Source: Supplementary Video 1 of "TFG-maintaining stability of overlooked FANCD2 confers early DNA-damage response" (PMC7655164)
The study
The authors compare two forms of FANCD2, the long-known V1 and the less studied V2, in human cells exposed to DNA damage, and test what the protein TFG does for them.

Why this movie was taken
It shows both forms in the same living cell after damage, and also serves as the control with normal TFG for a later movie of TFG-silenced cells. U2OS cells (human osteosarcoma line) were co-transfected with GFP-FANCD2-V2 (green) and RFP-FANCD2-V1 (red), exposed to UVB (25 J/m2) and filmed on a Leica SP5 confocal microscope. Layout, judged from the colours: green top left, red top right, merge bottom left, bottom right empty. The first image is at about 1 h 15 min after UVB. The figure legend gives one image every 30 min; the methods say every 15 min for 4-6 h and the text says up to 10 h, so interval and end time are unsure. No clock or scale bar is visible in the frames supplied.

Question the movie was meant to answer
After UVB, how do the intensity, location and focus formation of each FANCD2 form change over time in the same cell, and do the two forms differ?

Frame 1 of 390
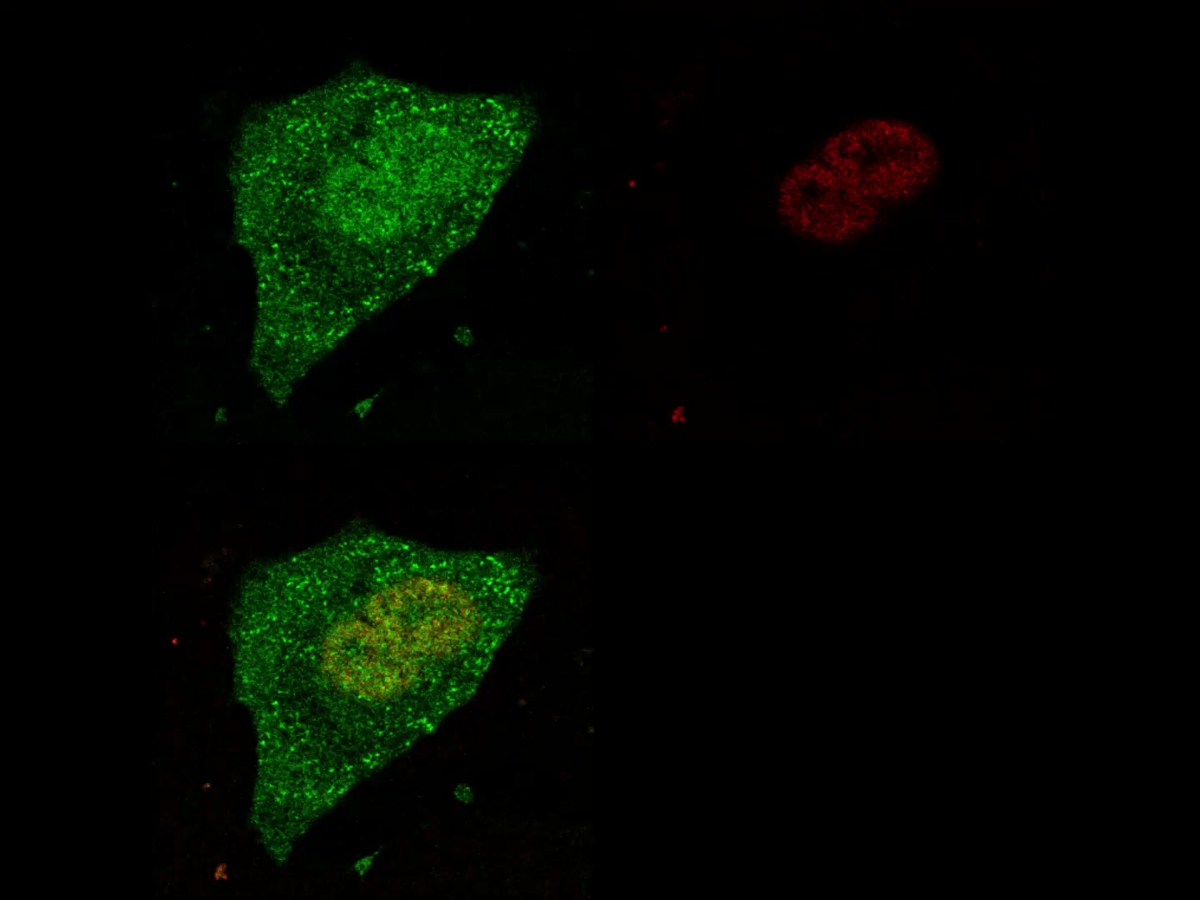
This U2OS cell is about 75 minutes into its response to UVB, and the two FANCD2 forms already occupy different compartments. UVB crosslinks neighbouring pyrimidines, and these lesions can stall replication forks. From other work, the Fanconi anaemia core complex then monoubiquitinates FANCD2 and its partner FANCI, which clamp onto DNA, protect forks and help organise repair; FANCD2 crowded at such sites appears as nuclear foci. The movie asks whether V1 and V2 make this response with the same timing and in the same places, with TFG at normal levels.

RFP-FANCD2-V1 is confined to the indented nucleus, finely grained and excluded from dark patches that are probably nucleoli. GFP-FANCD2-V2 fills both compartments: it is diffuse and modestly enriched in the nucleus, where it overlaps V1, and it also spreads through the cytoplasm with many bright puncta, densest near parts of the cell edge. Those puncta could be vesicle-associated protein or overexpression aggregates; they are not repair foci, since they lie outside the nucleus. Neither form shows distinct large nuclear foci yet. The cell is still well spread, with no sign of collapse. Without a pre-UVB image, this distribution cannot be attributed to damage, and differing tags and expression prevent comparing the absolute amounts of V1 and V2.

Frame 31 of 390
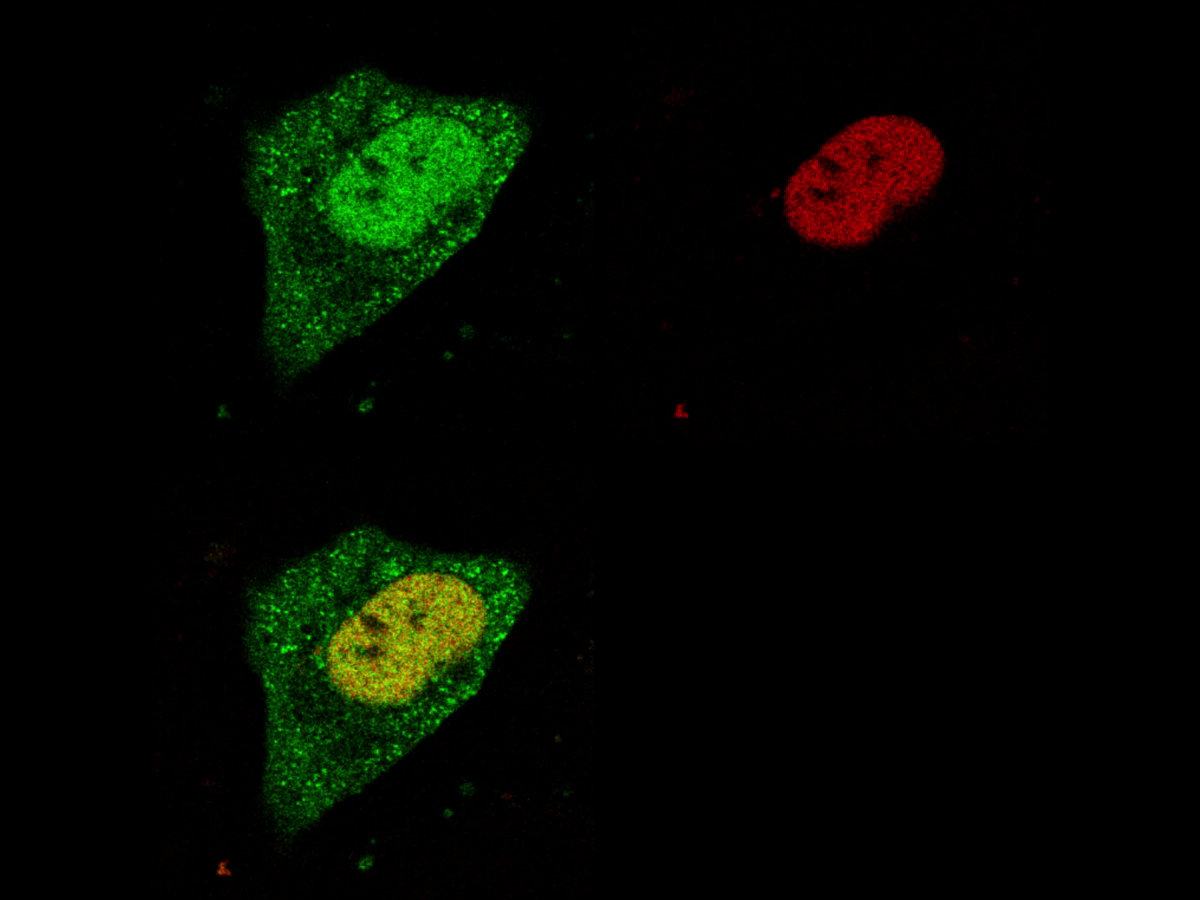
Both FANCD2 forms now appear more concentrated in the nucleus, and neither has gathered into distinct foci. Over what is apparently one imaging step (15 or 30 min), RFP-FANCD2-V1 becomes much brighter throughout the nucleoplasm. GFP-FANCD2-V2 goes from slight to clear nuclear enrichment, while its cytoplasmic haze and peripheral puncta weaken but persist. Both forms are excluded from the same dark, probably nucleolar, regions.

V2 could be entering the nucleus from its cytoplasmic pool. V1 has no visible cytoplasmic reserve, so a true rise would need new synthesis or slower turnover. However, the nucleus also becomes fuller and sharper as the thin cell margins fade, so the confocal plane has probably moved from near the glass to mid-nucleus, which could explain much of both increases. The indentation and weak V2 enrichment noted earlier may therefore partly reflect that low plane. If FANCD2 is loading onto damaged chromatin, it is too dispersed to show as foci here.

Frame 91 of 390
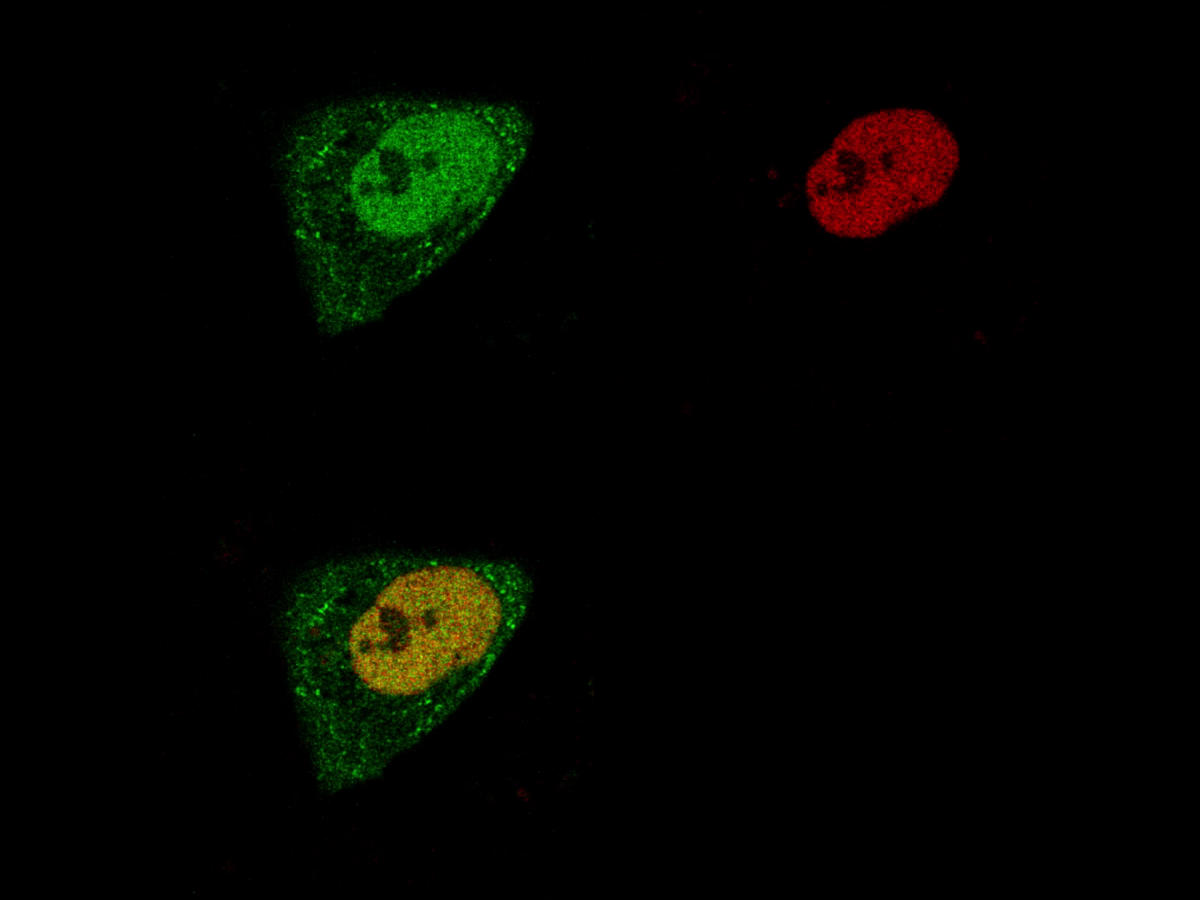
The two FANCD2 forms begin to diverge inside the nucleus: over two more imaging steps GFP-FANCD2-V2 dims there, while RFP-FANCD2-V1 stays about as bright. V2 dims in the cytoplasm too, and its puncta become sparser, lying mostly near the cell edge. The idea that V2 enters from its cytoplasmic pool is therefore weakened, because a transfer would brighten the nucleus as the cytoplasm faded. V2 may be turning over faster than it is made, but GFP bleaching would look similar. A focus change alone fits less well, since V1 in the same nuclear section does not fade with it.

The cell outline draws in, losing its upper lobe and shortening its tail. The cell may be retracting, though material on the glass also fades, so the plane has probably risen further. That could also explain the larger V1- and V2-free, probably nucleolar, areas. Neither form makes distinct foci, and V1 remains dispersed through the nucleoplasm.

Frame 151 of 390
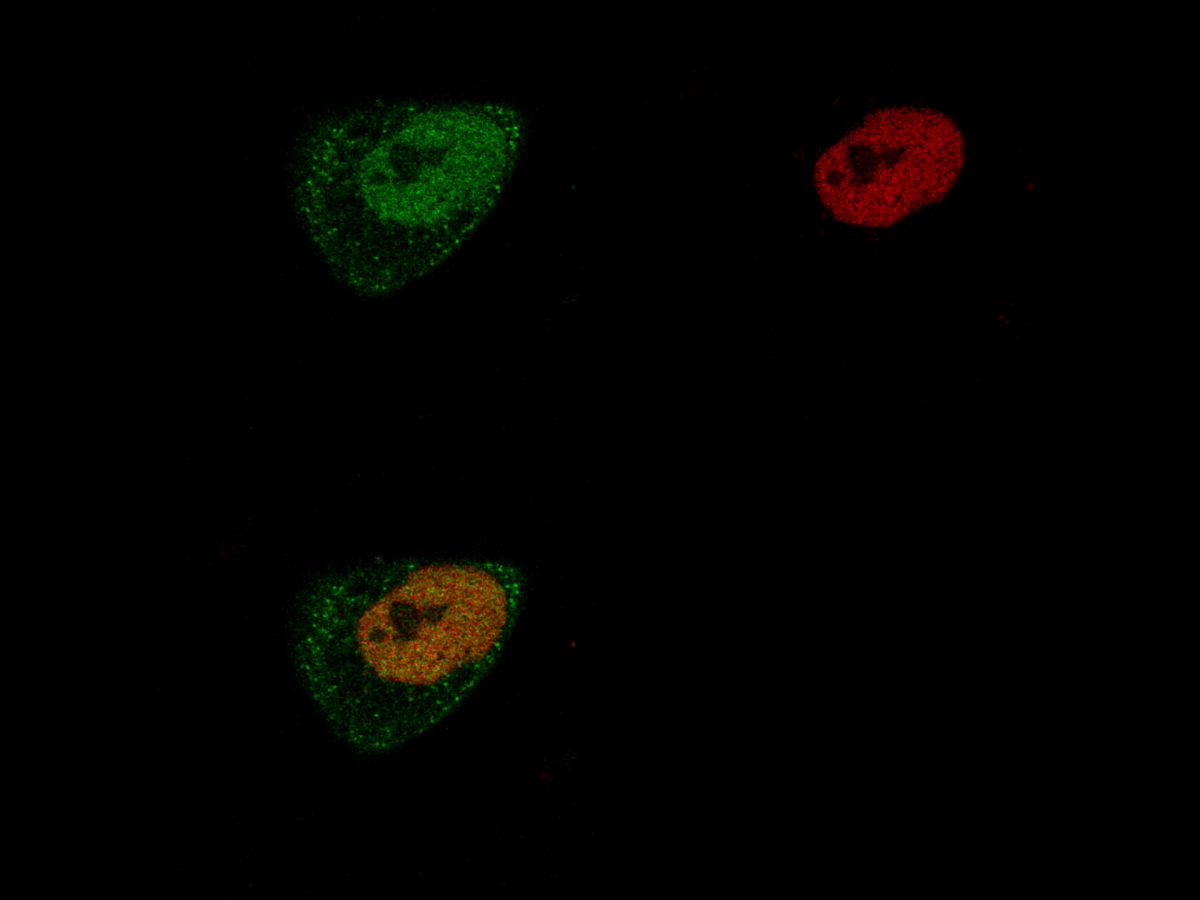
GFP-FANCD2-V2 keeps disappearing from the nucleus over two more imaging steps, losing more than a third of its signal there. The cytoplasm loses about the same fraction, so the nucleus is dimmer but still holds roughly 2.7 times the cytoplasmic signal. RFP-FANCD2-V1 dims by only about a tenth, so the balance between the two forms in the nucleus shifts further toward V1. V2's diffuse cytoplasmic haze thins while many puncta, especially near the cell edge, hold up better. The diffuse V2 pool is probably shrinking as a whole, with no sign of V2 being exported to the cytoplasm. Turnover could spare clustered V2, but GFP bleaching or a changing plane is not excluded.

Neither form makes foci, so V1's persistence is not yet evidence of assembly at damage sites.

The cell's tail shortens again and its corner rounds off, suggesting real retraction, though a rising plane would also trim it. The formerly separate, probably nucleolar, V1-poor areas now join: nucleoli may be fusing or reshaping, or this section may cut through their connection.

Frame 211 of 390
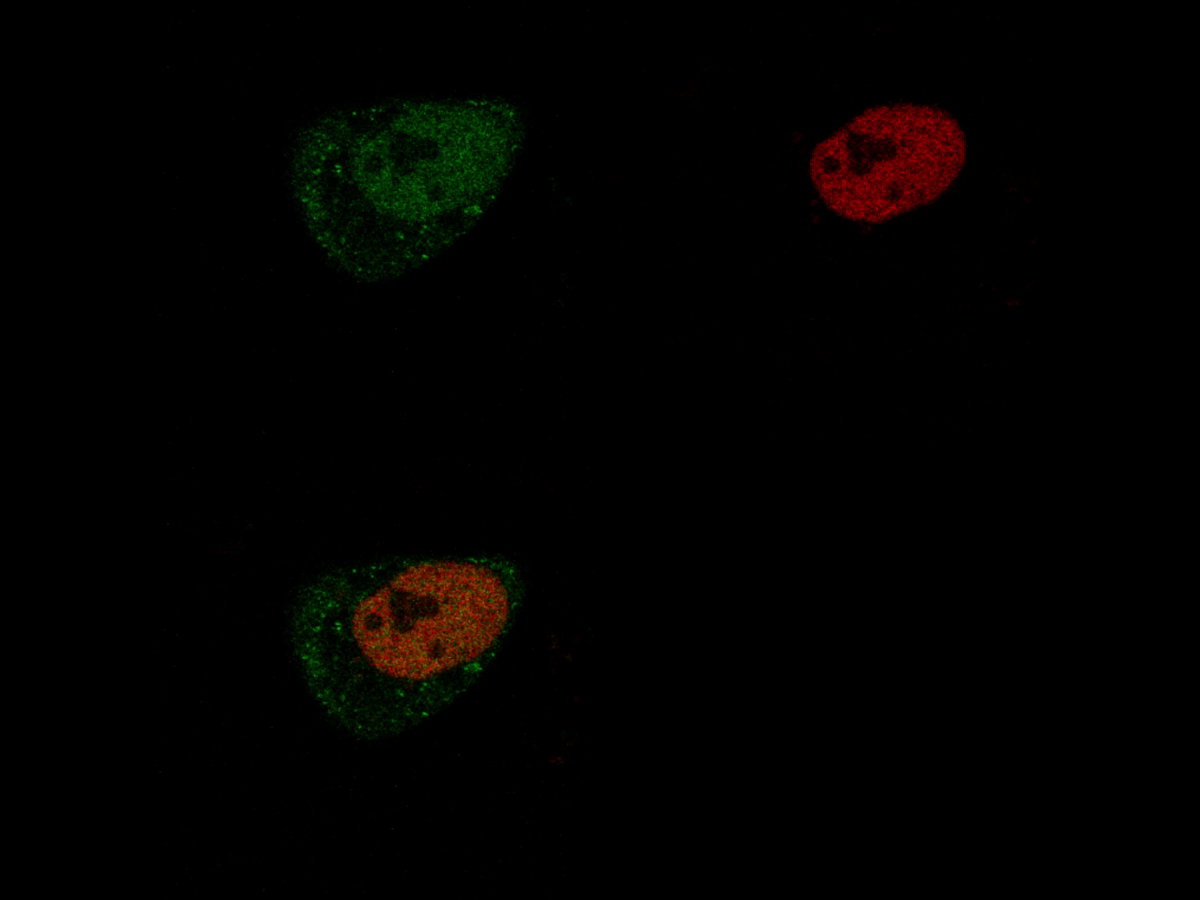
GFP-FANCD2-V2 goes on declining in both compartments over two more imaging steps, a little faster in the nucleus (nearly 40%) than in the cytoplasm (about 30%). The nuclear edge therefore becomes hard to see where cytoplasm crowds it, although the nucleus still holds about 2.4 times the mean cytoplasmic signal. RFP-FANCD2-V1 also dims, but by only about a tenth, and still fills the nucleoplasm. Cytoplasmic V2 puncta become fewer, but the brightest lose only about a fifth of their signal while the haze around them loses about a third, and they barely dim in the last step. This supports the earlier idea that clustered V2 is better kept than diffuse V2. V2 being degraded faster than it is replaced would fit, especially if clustering protects it; repeated GFP bleaching could still drive much of the overall decline, and puncta moving into the plane could keep the brightest ones bright.

Neither form assembles foci, so the widening difference is one of abundance or signal, not of recruitment to damage sites.

The nucleus stays broad and smooth-edged as the cell's tail shortens slightly, giving no sign of apoptotic condensation. The joined, probably nucleolar, V1-poor area becomes more compact and another V1- and V2-poor patch enters the section, so the nucleus has probably tilted or the plane has shifted.

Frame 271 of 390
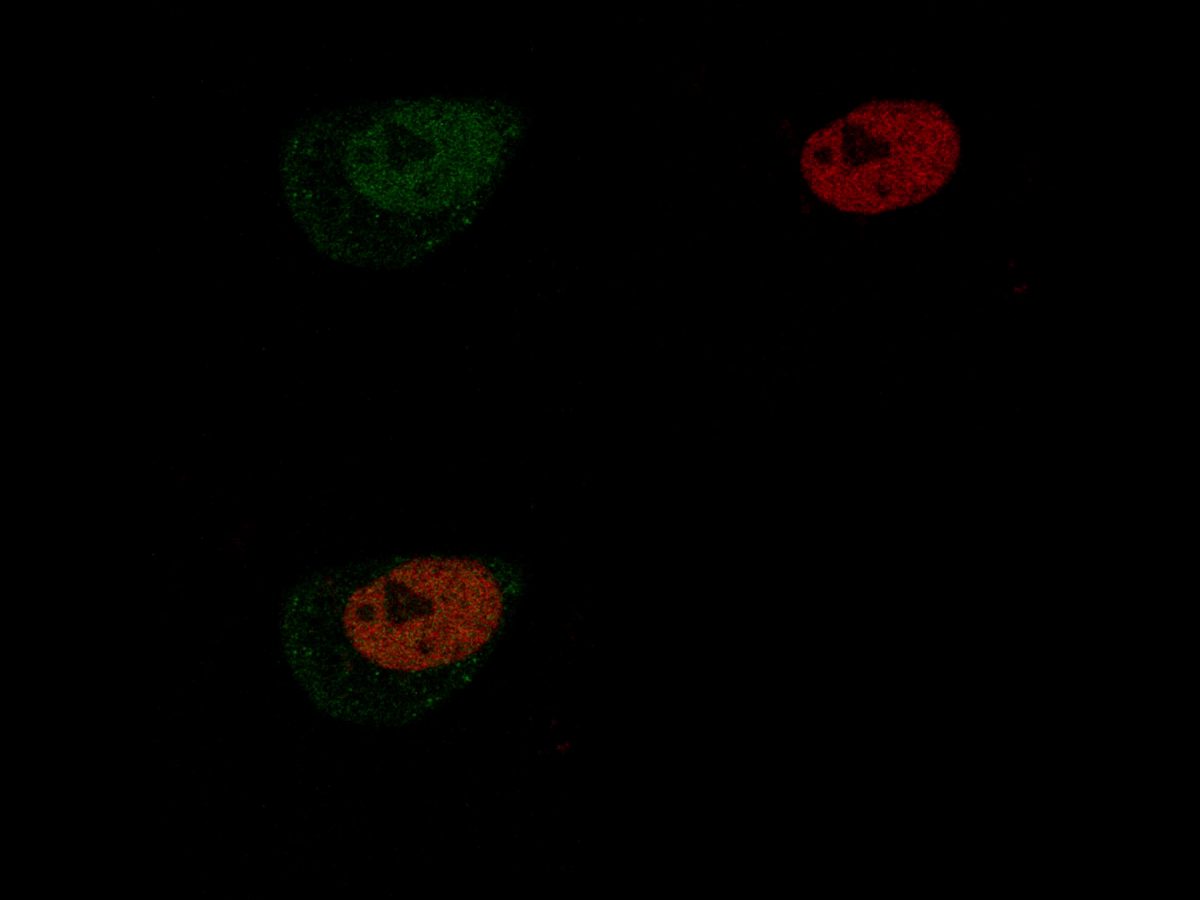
GFP-FANCD2-V2 is now lost more from the cytoplasm than from the nucleus. Over two more imaging steps the cytoplasm loses about a third of its signal and the nucleus about a fifth; nuclear loss slows in the second step (roughly 15%, then 9%) but does not stop. The nucleus therefore stands out more, although it is faint. The brightest puncta, which had been outlasting the haze, now dim by about 40%, mostly in the second step, leaving sparse small dots near the cell edge. A nuclear pool may be better retained, perhaps bound to chromatin, or import may partly offset loss. Simple bleaching of one uniform GFP pool explains this unevenness less well, but a shift in focal plane could produce it by changing how much cytoplasm is sampled.

RFP-FANCD2-V1 dims only slightly and stays evenly spread through the nucleoplasm without bright foci, so neither form visibly assembles at repair sites.

The cell's tail rounds off further. The nucleus keeps its size and shape, and the largest, probably nucleolar, V1-poor area hardly changes in area, so there is no sign of apoptotic condensation.

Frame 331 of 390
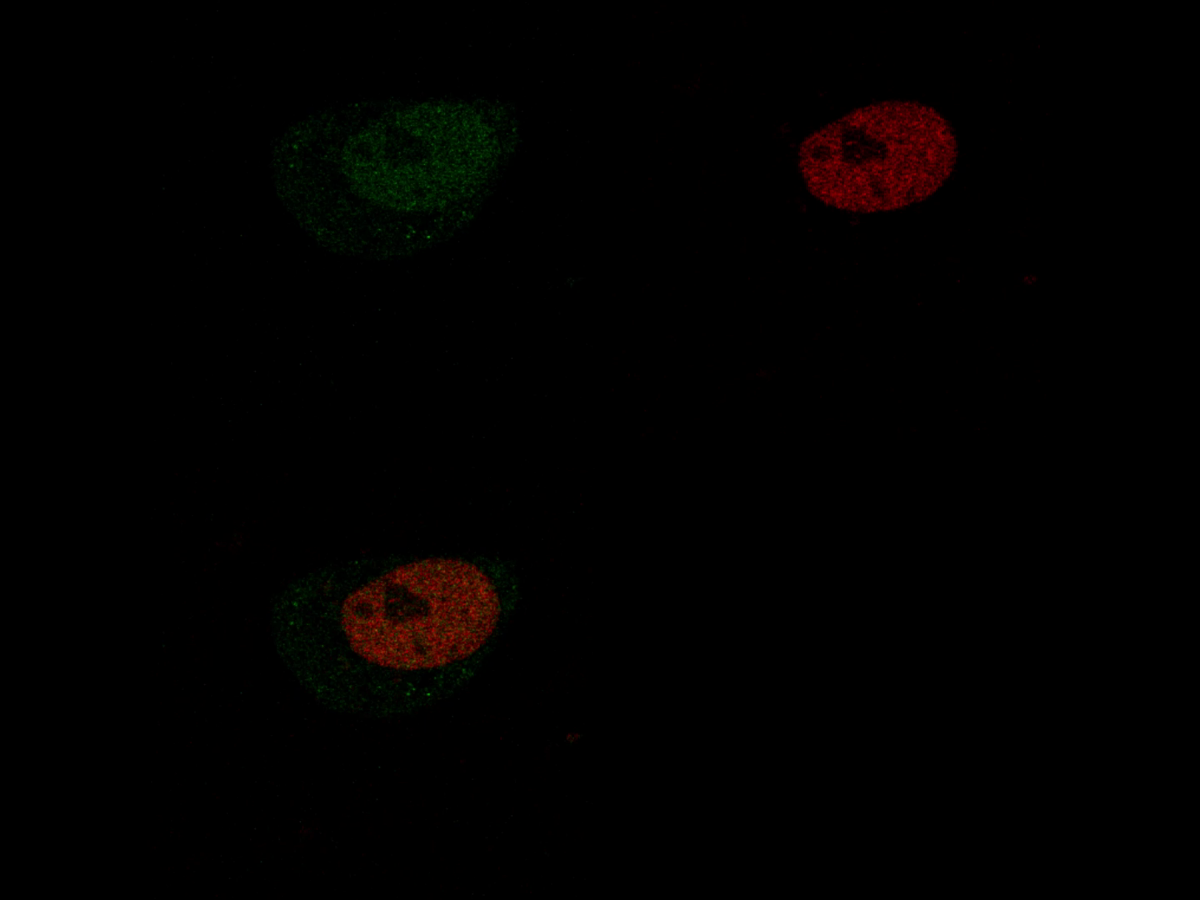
The cell keeps losing GFP-FANCD2-V2 faster from its cytoplasm than from its nucleus. Over two more imaging steps the cytoplasm loses about a third of its signal, thinning to a trace with a few scattered puncta. The nucleus loses a little over a quarter, about 15% in each step, and still marks itself out with roughly three times the cytoplasmic signal. The slower nuclear loss at the end of the previous interval was therefore brief and not the approach to a stable pool. Continued unevenness favours better nuclear retention, or import offsetting part of the loss, but the steady fractional decline is also what bleaching would give. Puncta differ in position from step to step, so they are probably mobile or passing through the plane rather than fixed aggregates.

RFP-FANCD2-V1 dims by about 15% and stays dispersed, so it dominates the nucleus further; neither form makes distinct foci. The small, probably nucleolar, V1-poor areas lose contrast in the last step, while the largest stays dark apart from a few V1 specks. A shifting section explains this more easily than V1 entering nucleoli. The nucleus keeps its size and smooth outline, with no apoptotic condensation.

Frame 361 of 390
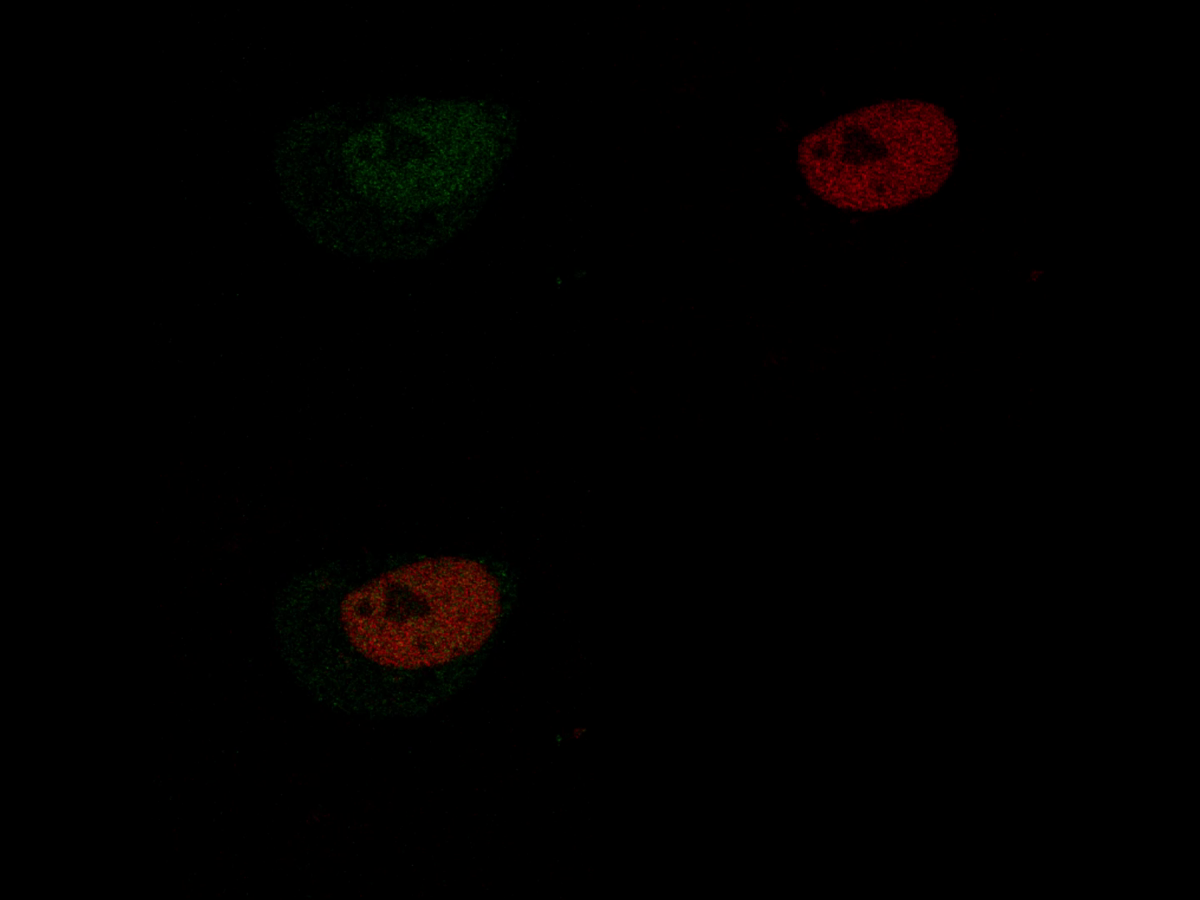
Over what is apparently one more imaging step, the cell loses a little more GFP-FANCD2-V2, about a fifth of what remained in the cytoplasm and about an eighth in the nucleus. The cluster of bright puncta beside the nucleus disappears and those near the cell edge become fainter, while the nuclear pool remains well above the cytoplasmic haze. Loss of these puncta in a single step fits mobile structures leaving the section or dispersing; the nucleus does not brighten, so there is no sign that their V2 moved there. Slow turnover or continued bleaching could explain the small overall decline.

RFP-FANCD2-V1 stays nearly as bright and evenly spread, so the nuclear balance still favours V1, and neither form makes distinct foci. The largest, probably nucleolar, V1-poor area becomes evenly dark again and the small round one regains a little contrast, while the third small patch shrinks almost out of view. Such mixed changes support a slightly shifting section rather than V1 entering nucleoli. The cell and nucleus keep their outlines, with no retraction or apoptotic condensation over this step.

